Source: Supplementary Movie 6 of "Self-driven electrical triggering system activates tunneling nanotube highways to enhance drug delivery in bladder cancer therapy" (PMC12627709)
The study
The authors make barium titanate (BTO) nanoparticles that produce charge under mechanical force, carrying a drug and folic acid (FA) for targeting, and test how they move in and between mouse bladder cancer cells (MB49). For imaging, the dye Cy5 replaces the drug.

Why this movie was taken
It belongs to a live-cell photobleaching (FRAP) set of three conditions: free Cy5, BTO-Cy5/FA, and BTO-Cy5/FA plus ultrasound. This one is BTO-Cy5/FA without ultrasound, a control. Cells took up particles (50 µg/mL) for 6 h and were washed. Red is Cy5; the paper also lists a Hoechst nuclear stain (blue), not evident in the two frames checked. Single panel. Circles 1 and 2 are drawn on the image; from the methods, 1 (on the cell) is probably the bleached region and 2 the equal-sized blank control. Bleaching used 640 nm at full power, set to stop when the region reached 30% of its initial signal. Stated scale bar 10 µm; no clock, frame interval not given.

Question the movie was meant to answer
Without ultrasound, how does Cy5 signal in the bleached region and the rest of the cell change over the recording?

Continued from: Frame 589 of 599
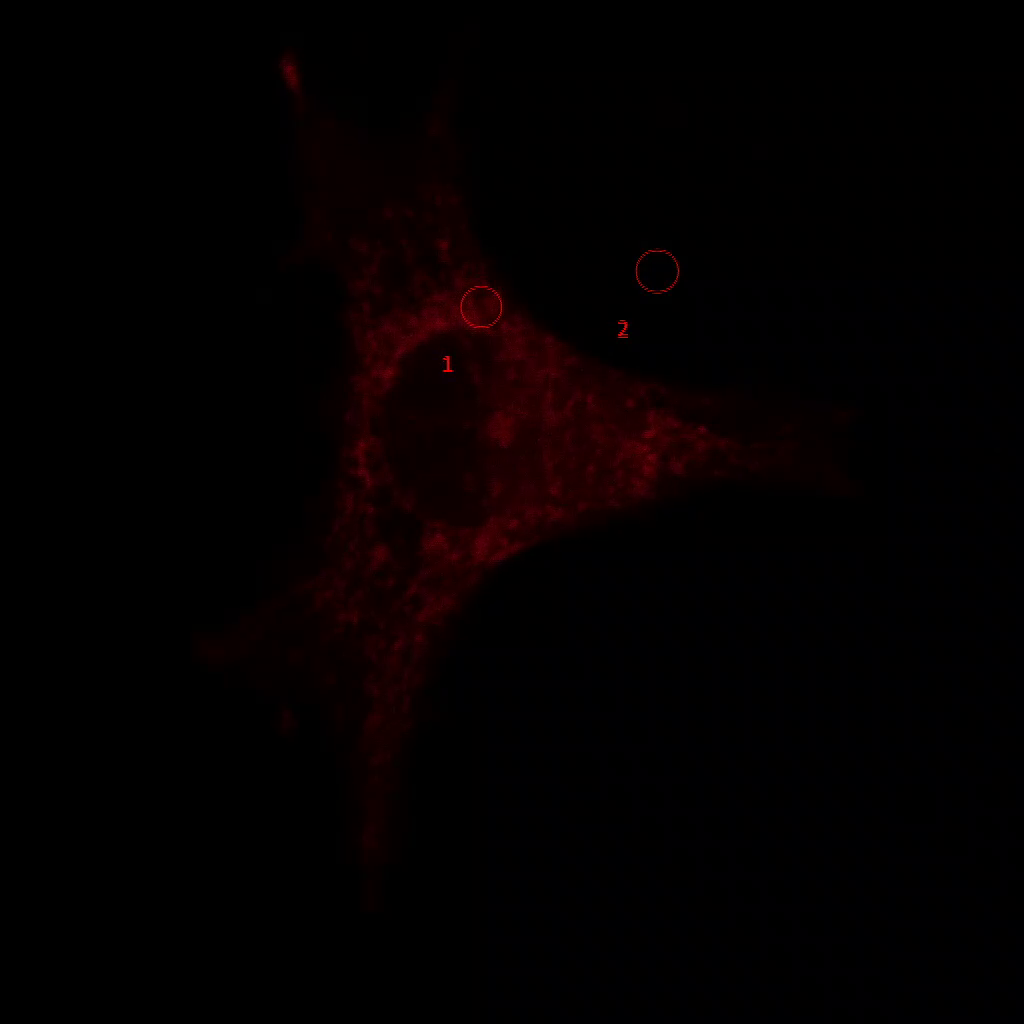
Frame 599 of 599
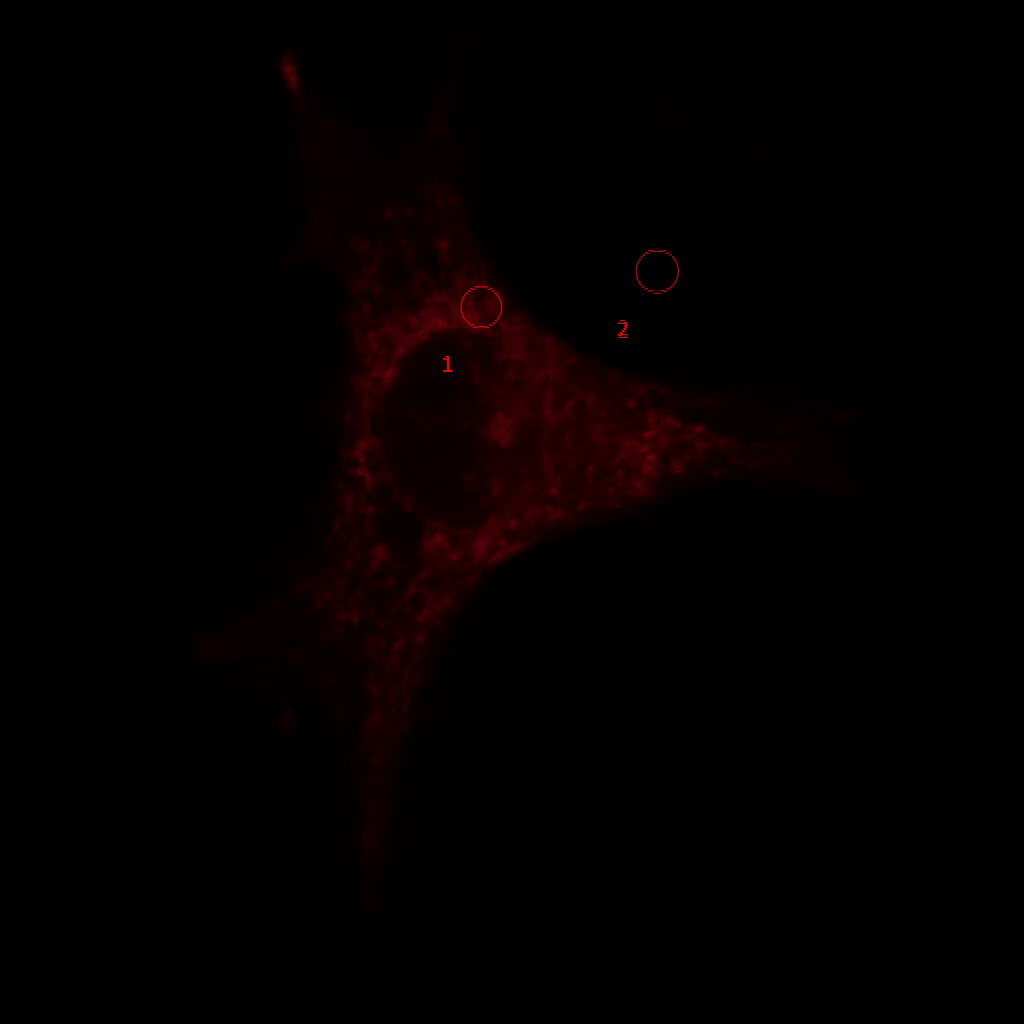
The cell ends the recording with the bleached patch partly refilled but without its grains. Over these last ten frame steps, region 1 holds about 79% of its original signal and no distinct Cy5-loaded structure enters it. The nuclear-flank patch, the process-base grains and the distant clump stay in place, and small changes in the thread beside the nucleus and the clusters opposite region 1 are close to flicker.

Without ultrasound, then, the bleached region loses its bright cluster and regains a diffuse signal, first quickly, then slowly, up to a plateau. Measured against distant cytoplasm, which also became brighter over the recording, the patch has regained about 40% of what it lost. The rest of the cell exchanges sharp grains for smoother haze as its organelles shift locally. This fits Cy5 split between organelles that rarely travel far and a diffuse pool that can move, which may have grown during imaging. No marker shows whether that diffuse Cy5 is still attached to particles.

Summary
The mouse bladder cancer cell holds Cy5 in grains and short threads around the nucleus and in its processes, a pattern that fits endosomes and lysosomes, mitochondria, or both. No clock is given, so times are frame numbers. The laser takes region 1 to about 28% of its original signal between frames 5 and 26. Neighbouring organelles then brighten briefly and lose their grains to haze, in a front that spreads along the perinuclear arc to about five circle radii from the patch centre by frame 50.

The patch refills with diffuse Cy5, to 43% by frame 85, 64% by 333 and 76% by 461, then levels off near 79%. No bright carrier visibly enters. Haze rises across the cell, and from about frame 255 grains lose contrast. Organelles regroup locally, and a distant clump creeps toward the cell body.

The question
The movie largely answers this. Without ultrasound, the bleached region regains about 70% of the signal it lost, or about 40% when measured against distant cytoplasm, which itself brightens by roughly half up to about frame 400 and then dims. The return is smooth haze and never grains. This fits two pools: organelle-bound Cy5 that stays local and a diffuse pool that moves. The pool sizes remain uncertain because the cell brightens overall, focus may drift, the spreading front disturbs the neighbours, and region 2 lies outside the cell. A slight shift of the cell beneath the circle explains little of the gain.

The matching recordings help only partly, with one cell each. The free-Cy5 cell also holds grains and threads and brightens, so this pattern does not by itself identify particles; its patch recovers from about 27% to 37%. The ultrasound cell recovers fully, but its signal starts to return only after about frame 146.

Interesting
The spreading front is the most unexpected event. Brightening before loss argues against stray light alone. Light-stressed organelles may release concentrated, quenched dye in turn. A cationic dye released from neuronal mitochondria becomes brighter as it unquenches (PMC3587568), and Cy5-labelled siRNA delivered by nanocarriers has been found in mitochondria and not lysosomes (PMC13486756). A similar front appears in the ultrasound cell, but not clearly in the free-Cy5 cell. Confidence is high in the front, low in the cause. Test with mitochondrial and lysosomal markers, a membrane-potential dye and lower laser power.

A Cy5 patch beside the nucleus, facing the broad cytoplasm, is indistinct at frame 1, hazy by 85 and distinct by 333. It brightens about sixfold, more than the surrounding cytoplasm. It could be cargo or freed dye gathering in a Golgi or recycling compartment near the centrosome, or a structure entering focus. Confidence is high that it emerges, low on identity. Test with Golgi, Rab11 and centrosome markers in z-stacks.

Grains give way to haze, and signal over the dark nuclear area about doubles. Cy5 could be leaving particles or damaged organelles, but focus drift also fits; imaging bleaching alone would not brighten the haze. Confidence is high in the change, low in the cause. Test with unbleached controls, separately labelled particles and galectin-3, a marker of ruptured endosomes.

The distant clump moves toward the cell body, mostly before 333, then slows. A retracting process or motor-driven transport could do this. Confidence is high in the movement, low in the cause. Test with a membrane label and dynein inhibition.

